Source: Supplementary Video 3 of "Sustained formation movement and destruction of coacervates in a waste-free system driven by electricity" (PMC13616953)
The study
The authors put a cysteine-containing, positively charged peptide (KKKC) and the polyanion poly(acrylic acid) (pAA) in a small well with two flat silver electrodes 7.4 mm apart, apply a voltage, and study coacervates (liquid droplets of oppositely charged molecules). The system is cell-free. The peptide's thiol can be oxidised to a disulfide-linked dimer; methyl viologen (MV) is a small redox molecule tested as an electrocatalyst.

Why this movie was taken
It compares zoomed-in regions beside each electrode with and without MV (2.0 equiv.). All samples are KKKC:pAA at a 2.5:1 charge ratio, under 0.7 V. After a title card, there are four labelled panels: anode + MV (top left), cathode + MV (top right), anode no MV (bottom left), cathode no MV (bottom right). Anode and cathode views come from separate samples. Bright-field microscopy, shown in grey, no fluorescent marker; title card says 20x zoom. Clock in hh:mm, reaching 15:50; scale bar 50 µm.

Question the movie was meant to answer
How does the droplet population beside each electrode change over about 16 h, and does it differ with and without MV?

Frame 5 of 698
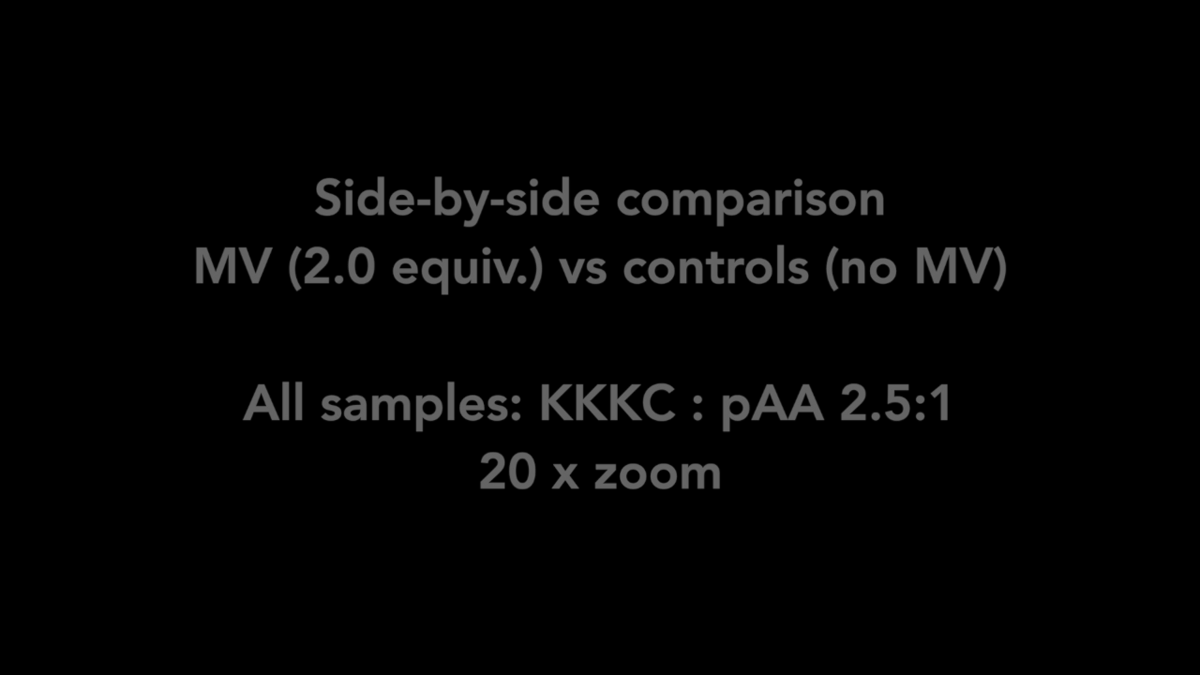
The system is a cell-free mixture whose ability to form droplets should depend on the redox state of its peptide. KKKC carries positive charge on its three lysines, and these pair with the carboxylates of poly(acrylic acid). When enough charges pair, counterions and water are released and the polymers separate into dense liquid coacervates. The cysteine is the switch: two thiols oxidise to a disulfide, and the dimer, with about twice the charge per molecule, should bridge pAA chains more strongly than the monomer. In other peptide–polyanion systems, such a gain in multivalency favours droplets, and reduction back to monomer weakens them.

The voltage separates these reactions in space, with oxidation favoured at the anode and reduction at the cathode. Methyl viologen may shuttle electrons between electrode and peptide, so comparing samples with and without it tests whether electron transfer limits the response. Redox need not be the only cause: the field could also draw pAA toward the anode and peptide toward the cathode, local pH could shift, thiols could bind silver, and dicationic MV could itself alter charge pairing.

The frame gives only the conditions, 2.0 equiv. MV against no MV at KKKC:pAA 2.5:1. No sample is visible yet, so whether droplets are present at the start remains unknown.

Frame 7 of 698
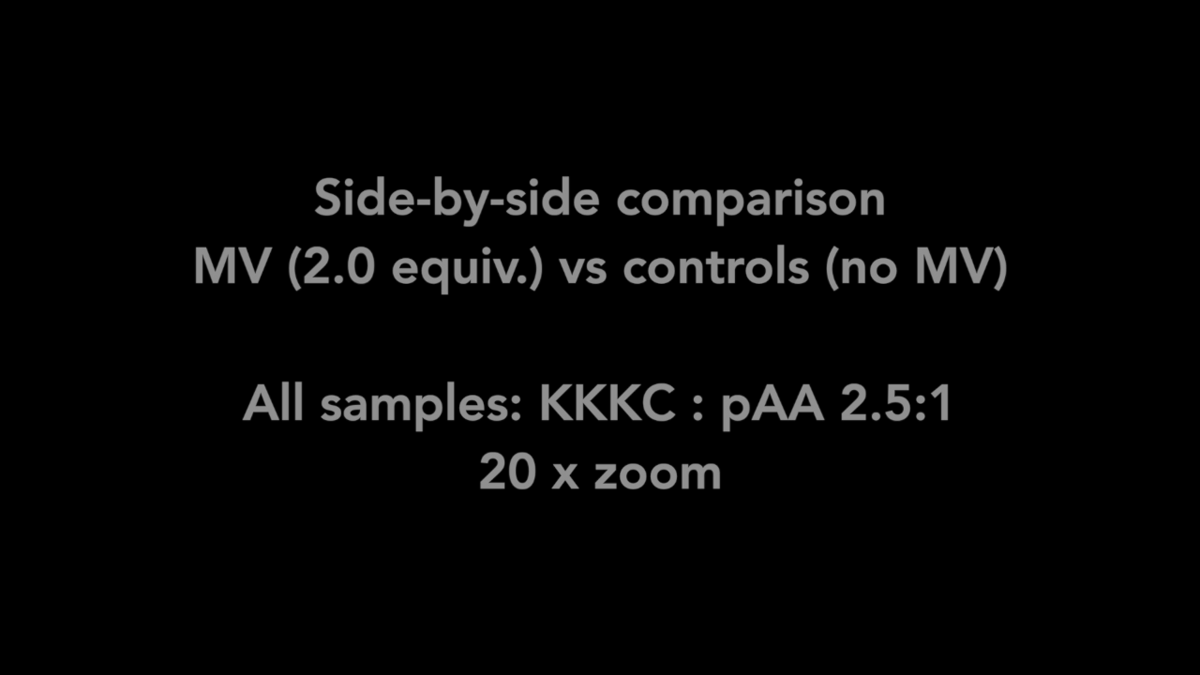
The peptide–polyanion mixture is still not in view: the title card is only fading in, so this interval says nothing about whether droplets exist, form or dissolve at either electrode.

The stated 2.5:1 ratio does help frame what follows. If it is read in the order written, peptide charge exceeds pAA charge in every sample, so the carboxylates would be the scarcer partner. Droplet formation would then probably depend less on adding peptide than on how tightly each peptide binds, which is the property dimerisation should change. Because the nominal ratio is the same in all samples, it should not by itself explain a difference between those with and without MV. MV does add its own dications and counterions, however, so salt screening remains an alternative to electrocatalysis.

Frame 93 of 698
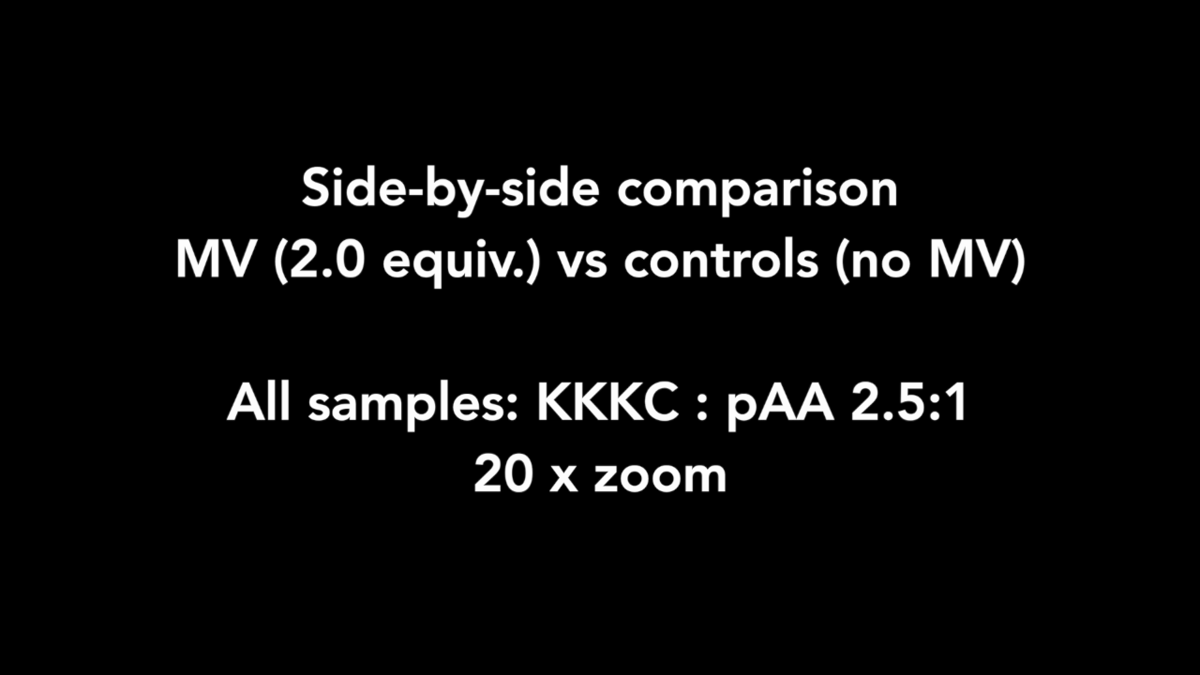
The peptide–polyanion mixture is still out of view behind the title card, so this interval shows no droplets forming, growing or dissolving, and the state of the samples before the voltage acts remains unknown.

Two kinds of transport set expectations for the panels to come. A peptide as small as KKKC probably diffuses at a few hundred µm² per second, so it would cross a 50 µm scale-bar length within seconds but need many hours to cover the 7.4 mm between electrodes. The field can be much faster than diffusion: in the study's Supplementary Video 1, droplets of this same 2.5:1 mixture drift toward the cathode at about 10 µm per second, 10 min after 0.7 V is applied. At that speed a droplet would cross the well in roughly a quarter of an hour. Redox products may therefore first alter nearby droplets, but droplets beside one electrode can have come from elsewhere, and drift alone could deplete the anode side.

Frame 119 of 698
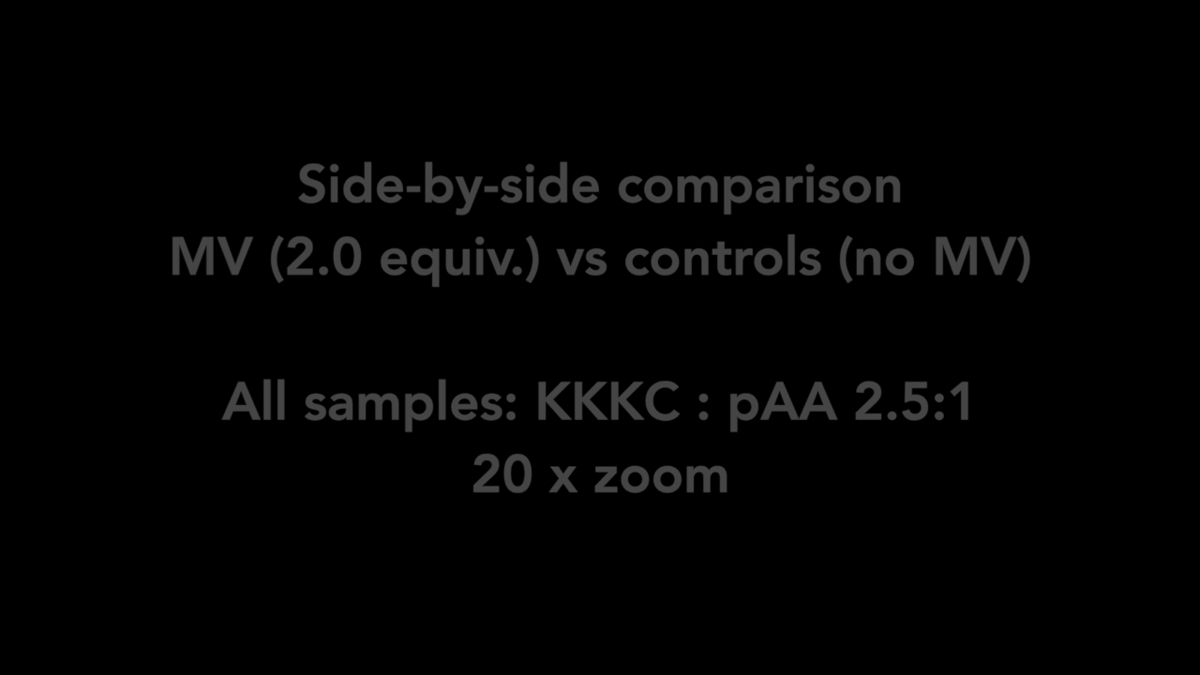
The peptide–polyanion mixture remains unseen: the title card is only fading out, so no droplet has yet been shown forming, growing or dissolving, and the starting state of the samples is still unknown.

The comparison has a limit worth keeping in mind. The samples without MV also sit under 0.7 V, so they control for the mediator but not for the voltage. Coacervate droplets elsewhere change without any redox chemistry, because they settle, fuse and coarsen over hours, and thiols can oxidise slowly in dissolved air. A change shared by all four regions would therefore probably reflect such passive ageing, whereas opposite changes at anode and cathode would point to the electrodes. Since the anode and cathode views come from separate samples, each region is best judged against its own first image.

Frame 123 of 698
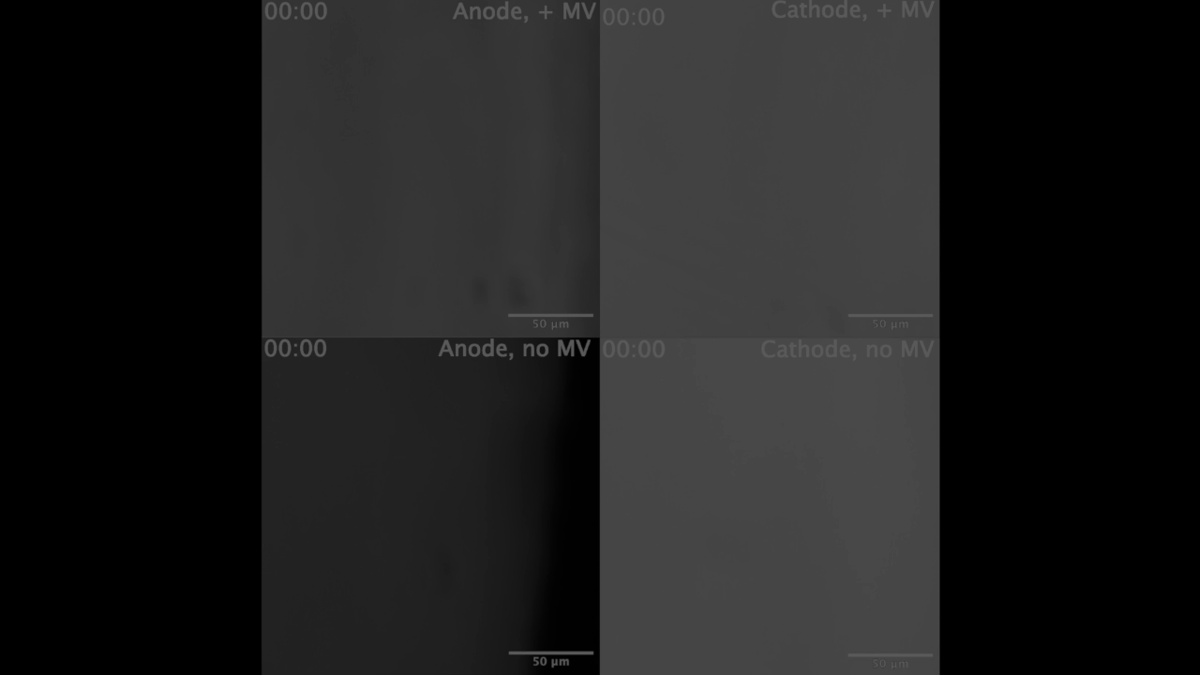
At the start of the clock, the state of the peptide–pAA mixture cannot yet be read. At 00:00, none of the four regions shows round, sharp-edged droplets, but the image is still fading in and the electrode margin beside both anodes is itself blurred, so small droplets outside the focal plane would be missed. The mixture could be a single solution, if KKKC monomer holds pAA too weakly to form a dense phase, or it could already contain droplets dispersed at mixing.

The regions with MV look the same as those without, which is equally uninformative at this focus. Droplets that come into view later will therefore not by themselves prove new condensation. The dark margin alongside both anode regions is probably the silver electrode or its shadow. The few blurred specks near the anode with MV lack a droplet outline, so I would not count them as coacervate.

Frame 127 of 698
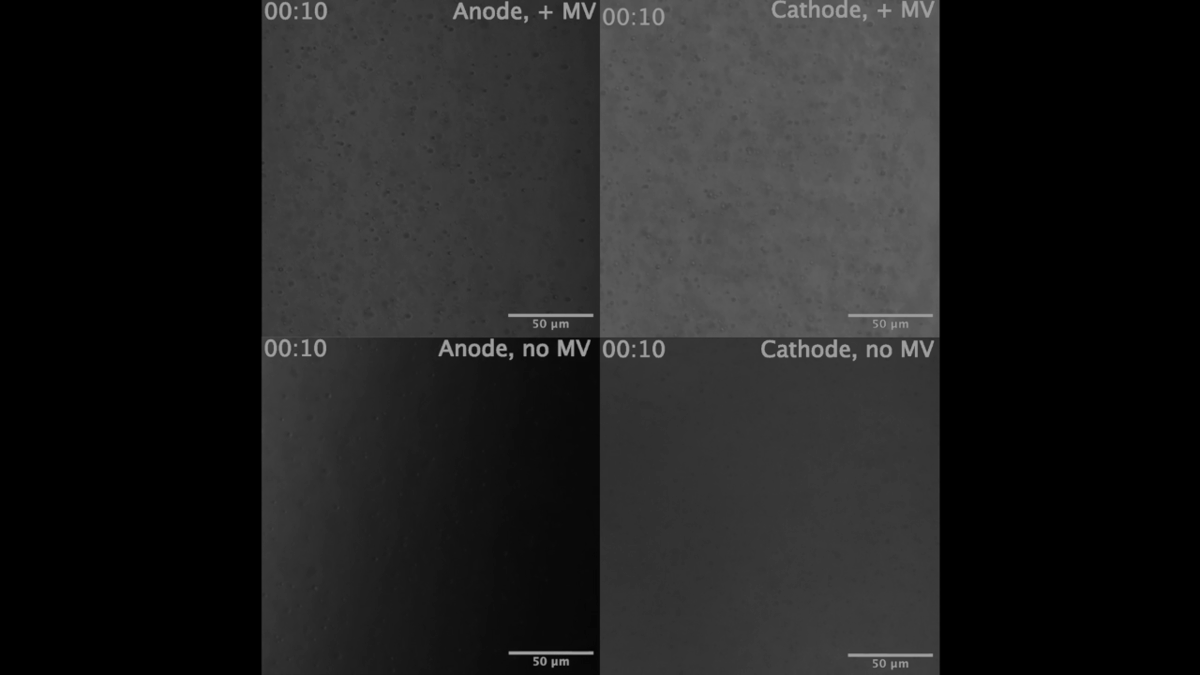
Coacervate droplets a few µm across are already present beside both electrodes, with and without MV, so KKKC and pAA are in two phases from very early on. The anode region with MV and the cathode region without MV show them by 00:05. By 00:10 the cathode region with MV is densely populated too, and the anode region without MV shows faint ones.

Dimer made at the anode could not have diffused 7.4 mm to a cathode in this time. The cathode droplets therefore probably reflect initial mixing, from KKKC monomer or dimer already in the stock, rather than electrode oxidation, and were simply out of focus at 00:00.

Without MV, the cathode region at 00:05 is packed with droplets that stop at a droplet-free strip some 30–50 µm wide on the electrode side. Early reduction, a local pH rise or field-driven movement could clear such a strip. By 00:10 the region still holds many tiny, faint dots, so its droplets have probably lost focus rather than dissolved.

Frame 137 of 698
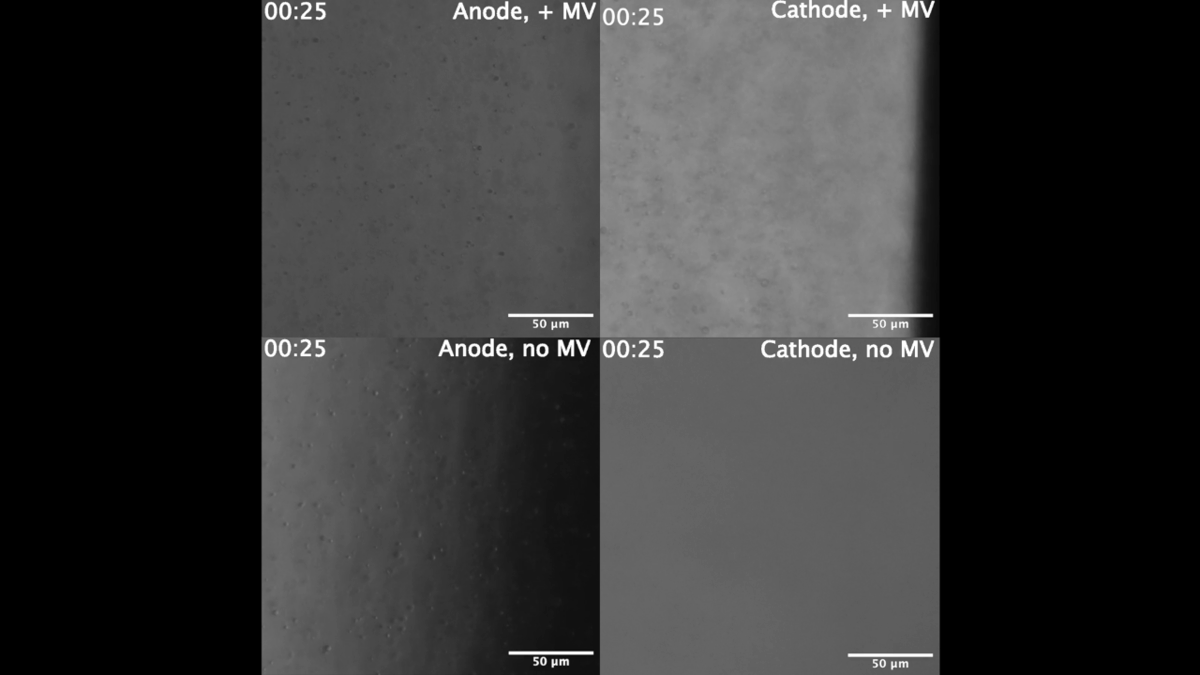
No change in the droplet population can be established here, because the cathode and anode views shift or refocus as droplets come and go. Beside the cathode with MV, droplets filled the region at 00:10, and by 00:20–00:25 sharp ones remain mainly on the side away from the electrode, with a blotchy haze beside it. Local reduction of dimer to the weaker-binding monomer could clear such a zone. The straight cathode edge has only now entered view, however, so a different strip is being compared, and the haze may itself be out-of-focus droplets.

Beside the anode with MV, droplets persist but look somewhat sparser, with no sign yet of oxidation-driven growth. Without MV, the anode region shows more distinct droplets a few µm across; oxidation could add some, but their sudden clarity since 00:20 suggests better focus. The cathode region without MV still carries tiny dots at 00:15 and is nearly featureless by 00:25, which cannot yet distinguish true dissolution from droplets lying outside the focal plane.

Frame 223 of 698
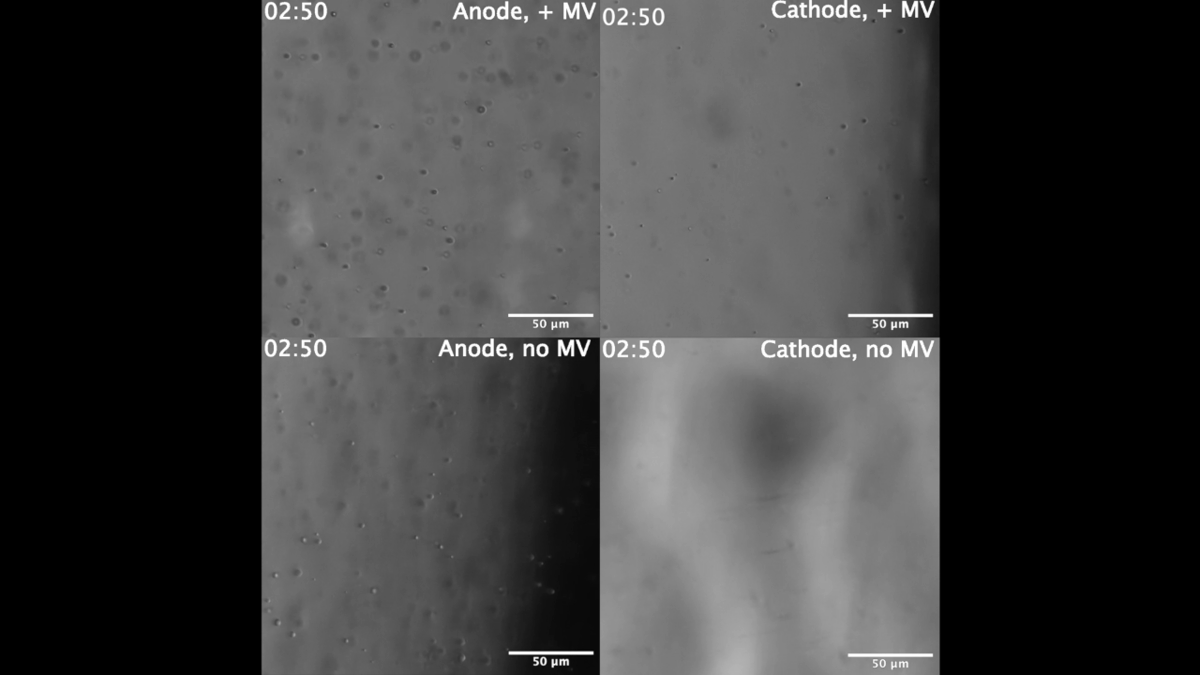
With MV, both electrode regions stay full of droplets for most of this interval. Beside the cathode, droplets 2–3 µm across reach up to the electrode by 01:10, with about 60–95 sharp ones per view until 01:45. The number then swings between about 30 and 115, with 31 at 02:50. Swings within 5–10 min fit droplets moving through the view better than dissolving and reforming; in the study's Supplementary Video 1, droplets of this mixture drift toward the cathode at about 10 µm per second.

Beside the anode with MV, typical droplets grow from about 2 to 3 µm and look more conspicuous from about 02:00. Dimer formation would favour this, but fusion and sharper focus may contribute. Without MV, anode droplets are most numerous around 01:00–01:35 and then thin slightly. The cathode region without MV shows round droplets and short streaks at 01:40–02:35, probably droplets moving during the exposure, and few by 02:50, while a hazy fixed pattern grows over them.

Electrode identity needs caution: the study's Supplementary Video 2 shows these same two MV recordings at the same clock times with the anode and cathode labels exchanged.

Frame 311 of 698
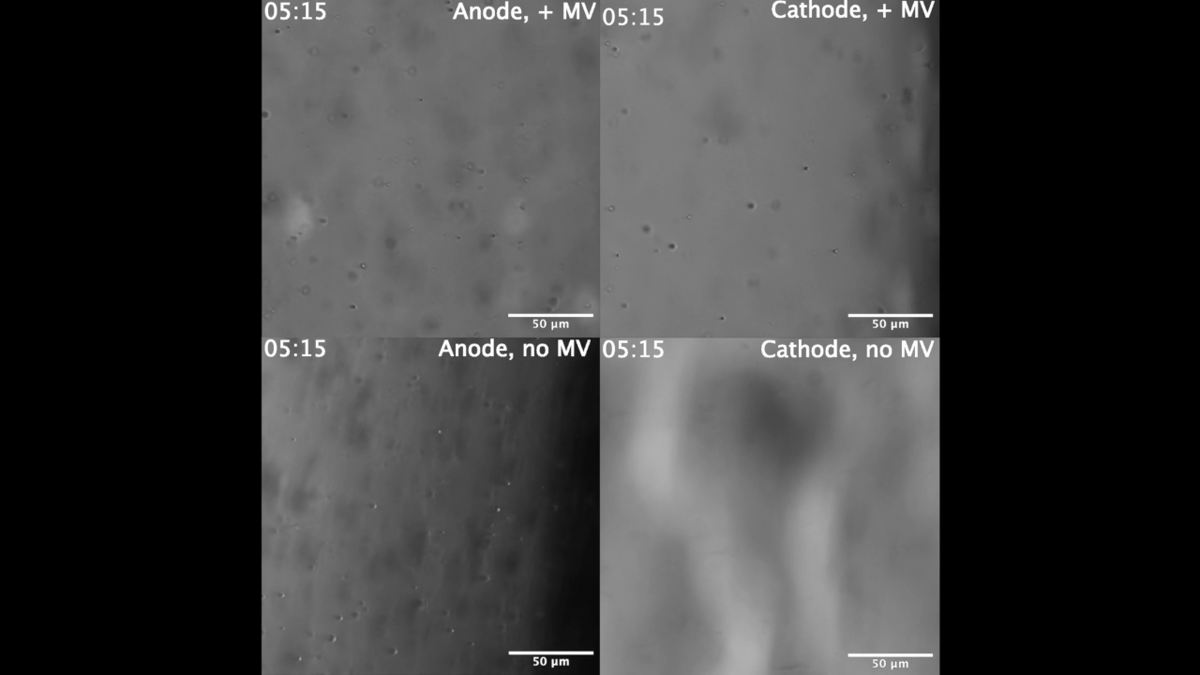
With MV, the cathode side empties abruptly while the anode side stays full. From 03:00 to 03:30 both hold comparable populations, roughly 60–110 sharp droplets per view. Between 03:35 and 03:45 the cathode view falls from about 80 to almost none, and afterwards it holds between none and about 40. The anode view keeps about 70–100 until 04:45, then thins to 60–75 by 05:15, when the cathode has 20–30. The contrast has narrowed but remains, as expected if MV helps reduce disulfides at the cathode, provided the labels are right.

A fall within ten minutes is fast for gradual local reduction. A moving droplet front, a change in drift or sedimentation could also produce it; nearby fixed shadows look much the same, so lost focus seems an incomplete explanation. Droplets this size would probably sink about a millimetre per hour.

Without MV, the anode droplets fall by about half without growing, and soft dark patches become more obvious behind them, possibly coacervate settling on a surface. The cathode region without MV shows only occasional specks or streaks over its hazy pattern.

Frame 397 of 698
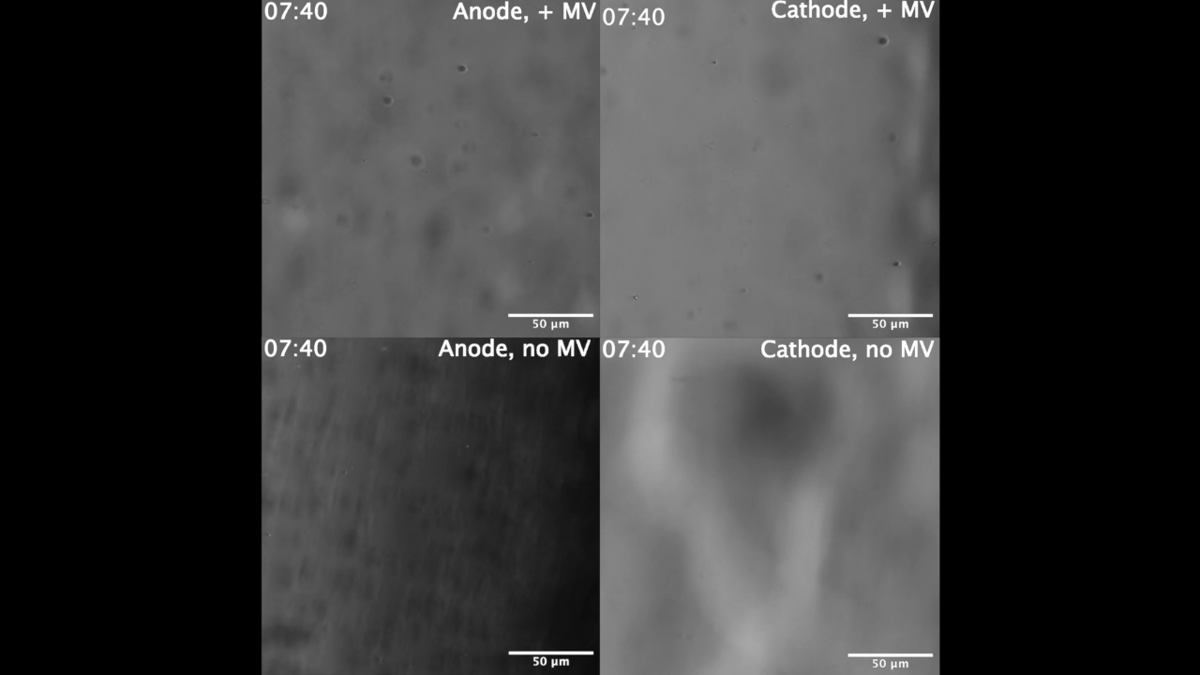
Without MV, the anode side now loses most of its visible droplets. Many small ones remain at 05:15–05:40, but only a few are left at 06:05–06:25 and almost none by 07:40. Without a mediator, the electrode may make too little dimer to replace droplets lost to settling, fusion or dissolution, and drift of positively charged droplets toward the cathode would also empty this side. The streaked background stays visible, so loss of focus is not complete, but the region darkens from about 06:00, which could exaggerate the loss.

With MV, droplets persist beside the anode, about half as many by 07:40, some about 5 µm across. Fewer, larger droplets fit coarsening at least as well as new condensation. If MV helps thiols oxidise there, dimer could slow the loss, though this movie does not measure it.

The cathode region with MV keeps fluctuating: nearly empty at 05:50–06:05, partly refilled at 06:15–06:50, then sparse again, with a few droplets near the electrode at 07:40. That favours exchange with surrounding liquid over steady, complete dissolution. The cathode without MV shows almost no droplets over its fixed hazy pattern.

